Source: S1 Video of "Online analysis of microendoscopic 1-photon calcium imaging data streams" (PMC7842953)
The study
The authors develop algorithms that extract the activity of single neurons from one-photon microendoscope video one frame at a time, and test them on published mouse recordings and simulated data.

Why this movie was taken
It illustrates one algorithm, OnACID-E, running on a recording from the dorsal striatum of a mouse moving freely in an open field (dataset inferred from the text). Neurons express GCaMP6f (brighter when calcium rises). Top left: raw data, with yellow outlines of all components (neurons and processes) identified up to that frame. Top right: inferred activity without background. Bottom left: summary image of the recent residual signal (local correlation times peak-to-noise ratio) used to search for new components; magenta squares mark accepted regions. Bottom right: reconstructed data, labelled "Denoised Data". The recording is 6000 frames at 10 Hz, 256 × 256 pixels; the first 200 frames were used for initialisation. The printed counter gives the recording frame (200 to 5992). Playback may skip or repeat frames. No scale given.

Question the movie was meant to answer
What does the algorithm identify in the field of view as frames stream in, and where and when are components active?

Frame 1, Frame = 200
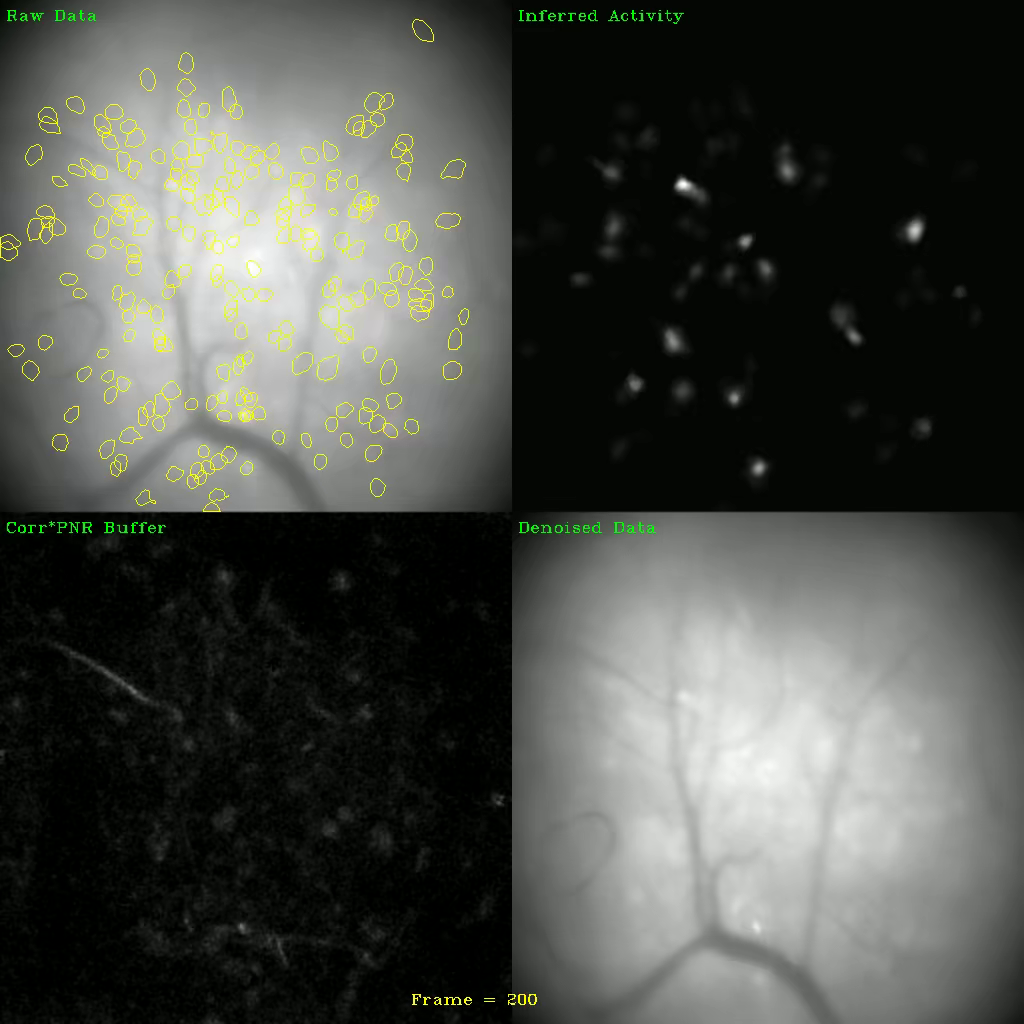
The dorsal striatum helps select and invigorate movement, and most of its neurons are GABAergic spiny projection neurons. From other work, these cells sit hyperpolarised until converging cortical and thalamic input drives them to fire, so only a small, changing subset is active at once. Spikes admit calcium, which GCaMP6f reports as a fast rise and a decay over hundreds of milliseconds. As the mouse moves freely, the recording tests which cells become active, and when, beneath the diffuse glow of out-of-focus tissue.

After the 20 s initialisation, roughly two hundred components are already outlined, mostly compact and soma-like, yet only a few dozen show clear inferred activity. The active ones are scattered, with a few much brighter than the rest, as expected of sparse striatal firing, though some faint ones may be decaying from earlier events. Branching vessels stand out because haemoglobin absorbs light, and they hide some cells beneath them.

The residual holds faint round patches, possibly neurons not yet found, but no accepted region is marked. Its brightest streak follows a thin vessel seen in the reconstruction, and weaker signal lines the large trunk, so blood flow or slight vessel movement probably explains these better than a neurite.

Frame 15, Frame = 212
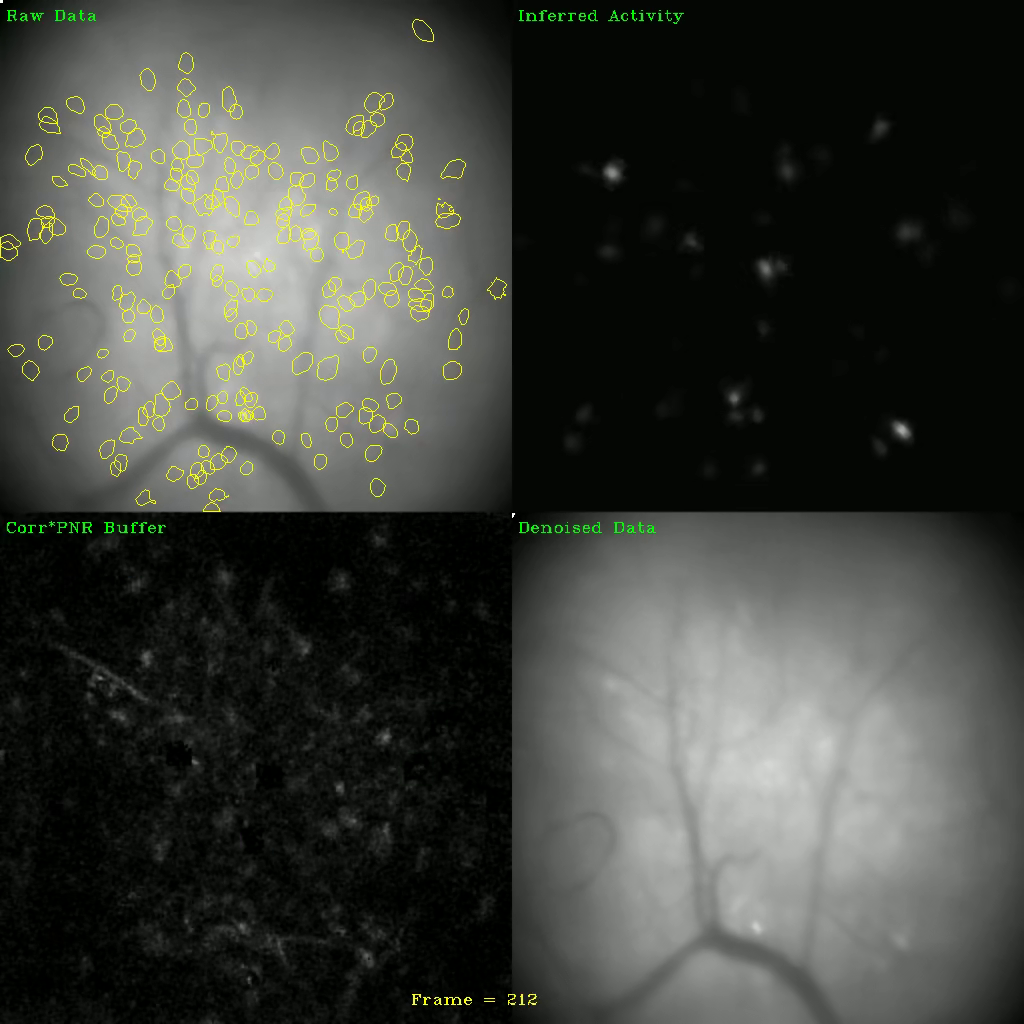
Over these 1.2 s the active ensemble turns over, as expected when each spiny neuron fires briefly and GCaMP6f then decays. The pair that was brightest beside an upper vessel is already dim by frame 204 and nearly gone by 212. Meanwhile a cell low on the right, dark at 200, lights up strongly within 0.4 s and then starts to fade, and a central cell peaks at 204.

Activity also exposes cells that silence had hidden. At 204 the residual gains an intense spot with a short tail beside the left vessel, probably a soma with a proximal process. By 212 the residual there is emptied, and a faint, elongated component has appeared at the matching place in the inferred activity. Two more outlines appear toward the right edge.

The diffuse glow drops too, with fewer cells bright. Declining out-of-focus neuropil activity could explain this, but blood volume or movement could contribute. The vessel streak weakens without becoming a component.

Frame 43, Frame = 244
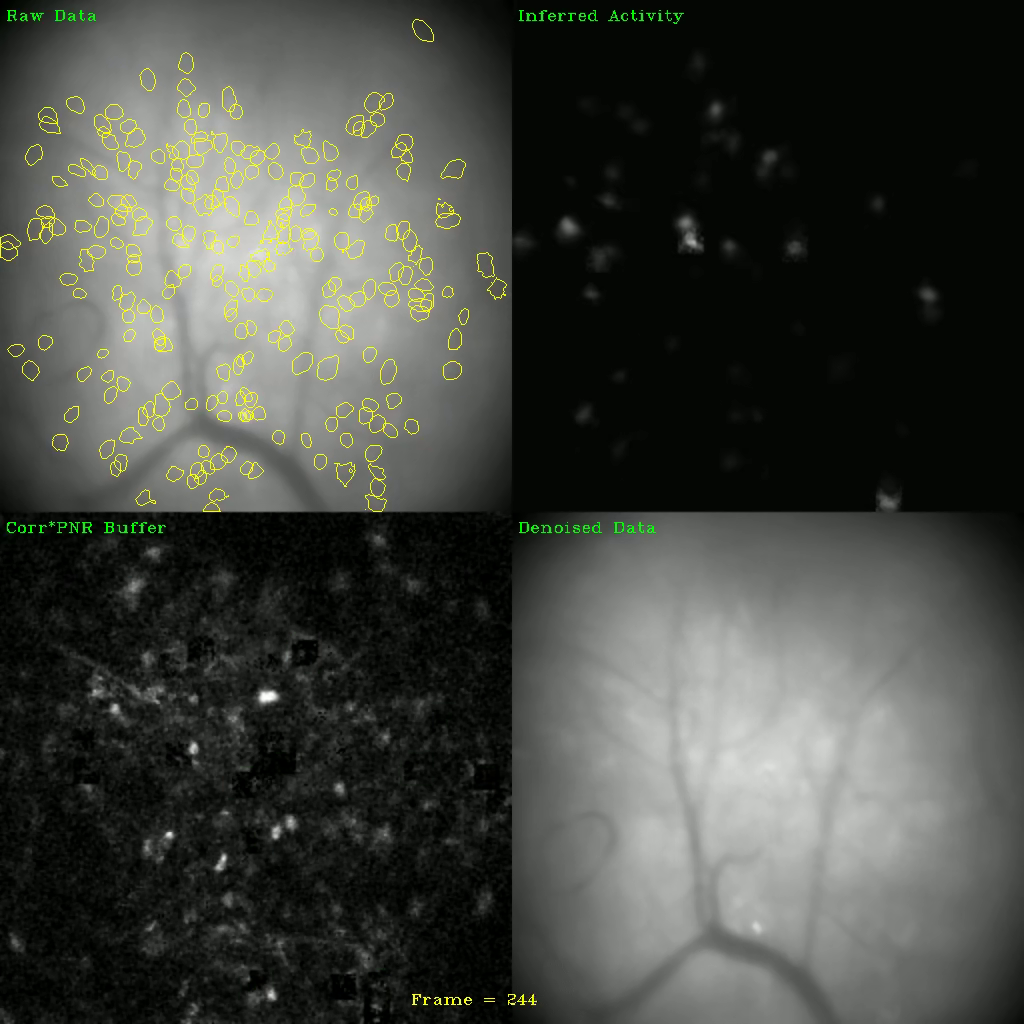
The striatal population passes through a brief rise in activity, then quietens. By frame 229 several cells are strongly active, led by one beside the right vessel that was dark at 224; it dims by 234 and is faint by 244, as expected of a short burst followed by GCaMP6f decay. The diffuse glow rises and falls alongside, which favours a neuropil contribution, although blood volume or movement could still add to it.

As silent cells fire, more are found: regions are accepted at 222, 224, 229 and 234, with new outlines in the centre, at the left and right margins and along the lower edge. One newly found lower-edge cell appears at 224, peaks near 229 and then only declines to about half by 244. A single slow transient is enough to explain this, so it does not show repeated firing.

The component found earlier beside the left vessel brightens anew by 244, supporting a neuronal identity. Its neighbour brightens too, through co-firing or shared signal. Fresh compact residual spots suggest further cells, or neurites where elongated, still unassigned. However, the whole residual image roughly doubles in brightness between 212 and 244, probably because more frames are entering the summary, so not every new spot marks a new event.

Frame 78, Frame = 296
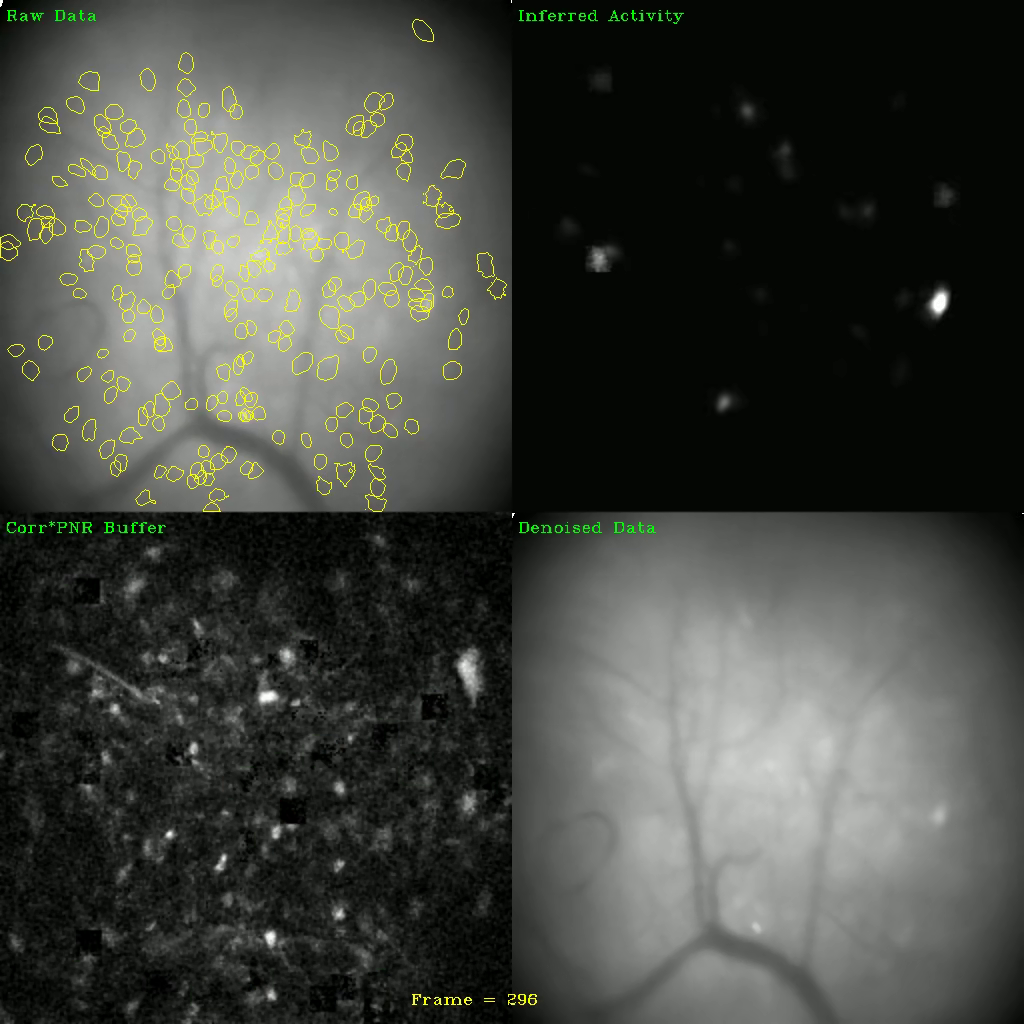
Activity passes from one small group of striatal neurons to another over these 5.2 s. A central cell leads at 262, one beside the right vessel at 272, an upper cell at 280, and by 296 a cell near the right side that was dark at 286 dominates and shows even above the reconstructed background. Each leader has dimmed by the next sampled moment or two, as expected of brief bursts. Behaviour is not shown, so whether this order follows the mouse's movements is unknown.

Firing keeps revealing hidden cells. A compact residual spot right of the right vessel at 254 is emptied by 262, and one at lower left, bright at 272, by 280; both places now carry outlines. Other regions are accepted at 272, 280 and 286, and the new upper-left component stays faintly active to 296.

A large patch near the upper right margin appears by 254 and persists unassigned. It is broader than the somata, so it is perhaps out-of-focus neuropil or tissue movement. The vessel streak strengthens again, still without yielding a component, which fits a vascular or movement origin.

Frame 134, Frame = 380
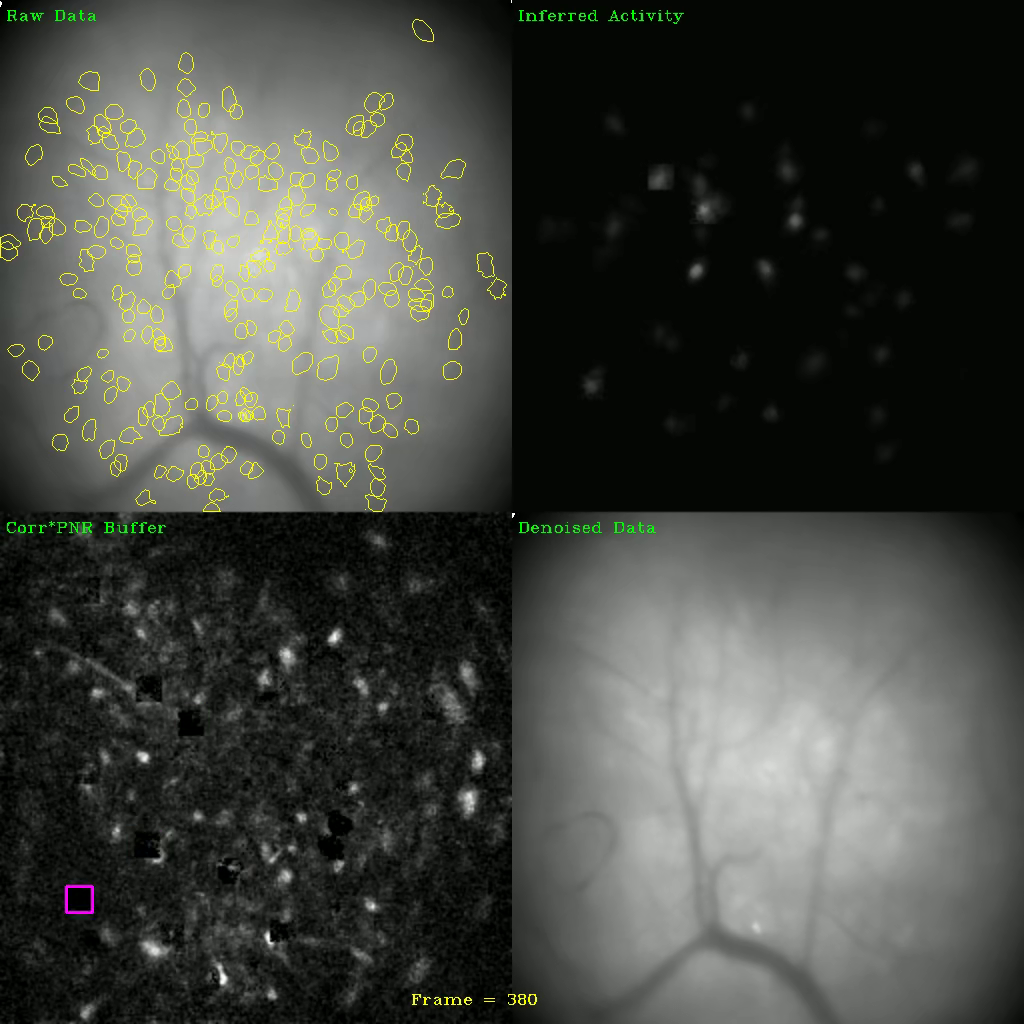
Striatal firing changes from a few strong bursts to many weak ones over these 8.4 s. The right-side leader fades by 308, and a cell left of the left vessel flashes at 327 and again at 368. An upper central cell is lit at 327, dims at 338 and brightens again through 346 to a peak near 356, so it fired more than once. At about 356 it and a cell below the vessel trunk nearly stand alone. By 374 and 380 dozens of faint components share the activity, but few are strong. The diffuse glow changes by only about 2% between these moments, within its usual fluctuation, so here it says little about neuropil.

A compact spot flares at the inner end of the vessel streak at 346 and is soon captured; its component is active at 380. It is probably a neuron beside the vessel, since the streak itself remains unassigned. Pickups continue right of the right vessel and at lower left.

The large upper-right patch shrinks and dims from 368, about 10 s after it appeared, while a fainter patch shows beside it. Because this image summarises recent frames, its earlier persistence may reflect one past event leaving the summary window rather than sustained activity.

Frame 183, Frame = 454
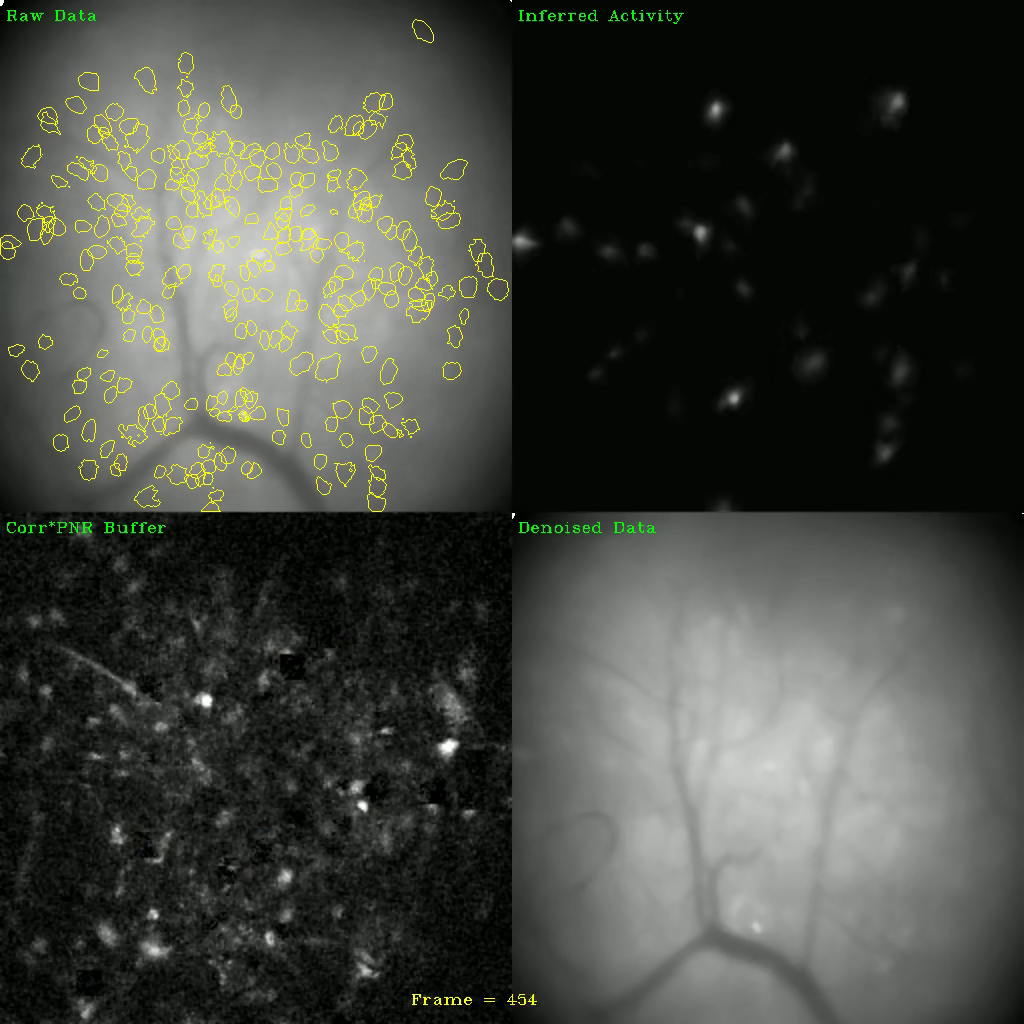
Striatal activity ebbs and then returns as a series of strong, local bursts. Only faint cells remain at 404; by 414 an upper cell and one just above the vessel trunk have lit up. By 434 a pair beside the left vessel, a central cell and a low-right cell lead. The low-right cell is brighter still at 442 and fades by 454, which suggests repeated spikes. By 454 the lead has passed to two upper cells, one at the left margin and one above the trunk. The diffuse glow is high at 434 and 442, but almost as high at 404, when few cells are strong, so it does not simply follow the resolved cells.

Two bright residual spots near the right margin are captured by 394, an upper one at 404, and another that flares at 434 by 442. Many outlines also change at once between 394 and 404, probably because known footprints were refitted, so not all of this growth is new cells. Compact signals beside the left vessel and near the right margin, strong from 434, remain unassigned. They may be new cells, or known ones whose shape is poorly fitted.

A tiny point above the trunk keeps almost constant brightness. It lies among outlines already present at 200 and shows modest inferred activity at 386 and 394 but none at 454, so it is probably a bright static source with only occasional activity.

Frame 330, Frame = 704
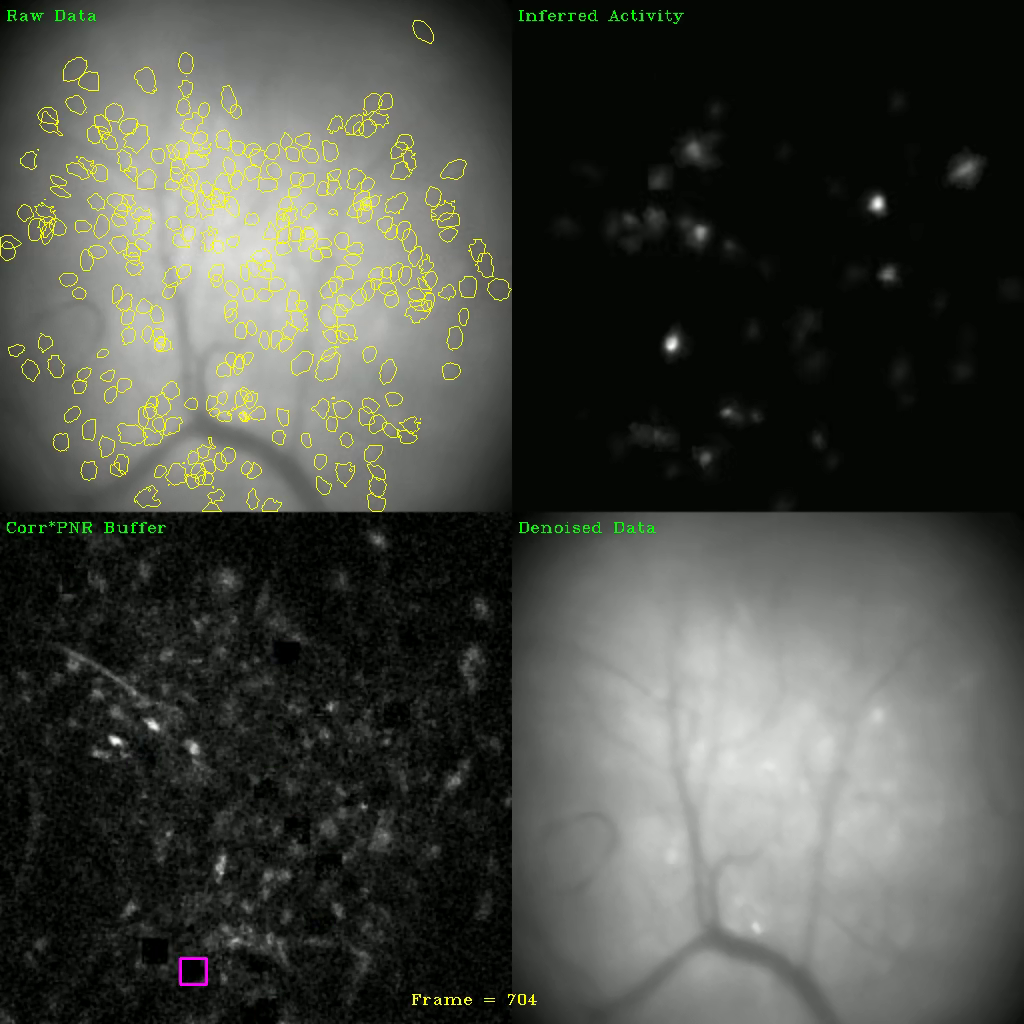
The same striatal cells are now recruited more than once within 25 s, so sparse firing is not a one-pass sequence. A cell beside the right vessel bursts with close neighbours at 531, is dark by 552, and fires again at about 588, at 604 and at 668. The left-margin cell bright at 454 has dimmed to a small fraction by 494, then stays lit at every sampled moment from 510 to 604, with separate peaks near 531, 564 and 588. Each fall and new rise is most simply a fresh burst, not lingering calcium. By 704 other cells lead, while a loose group left of the left vessel is weakly co-active. Whether nearby striatal neurons preferentially co-fire is disputed: some imaging finds it (PMC12844889), whereas sparsely labelled cells show no dependence on distance (PMC11057506), and scattered light could add to it here.

The bright residual beside the left vessel lasts to 494 and is emptied by 531. Later pickups add components at upper left and the lower edge. The region accepted at 704 matches a component already active. New residual spots among the weakly co-active group may be unfound cells or imperfectly fitted ones.

The steady point above the trunk again shows faint inferred activity at 704, so occasional firing remains possible.

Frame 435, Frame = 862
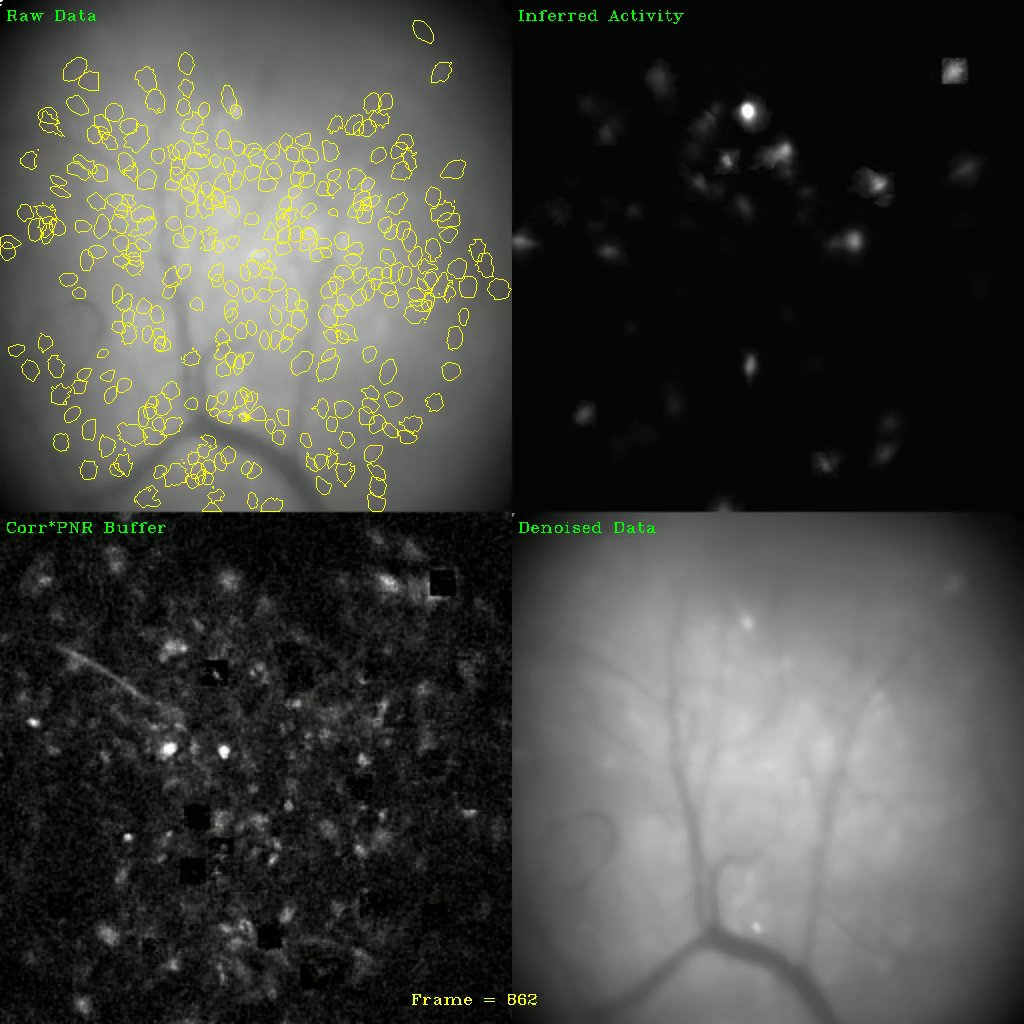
The striatal population passes through a lull, then a new round of bursts. Activity thins after 704 and only weak, scattered components remain at 792. By 840 many cells are active, led by a central pair, and the diffuse glow is strong. By 862 that pair has faded and the glow is lower, while an upper cell dominates with several active neighbours. This is local recruitment rather than a field-wide rise, although shared scattered light could exaggerate the grouping.

Firing still exposes unfound cells. A compact residual spot in the lower centre flares at 732 and is emptied by 760; another above the trunk, bright from 792, is emptied by 862. The new component near the upper-right edge is square because its fit has only begun, so its shape cannot yet identify it as a soma. Left of the left vessel, the earlier residual spots disappear, but a new one persists from 812.

The steady point above the trunk stays bright without clear inferred activity at 862, again favouring high baseline fluorescence with, at most, occasional firing.

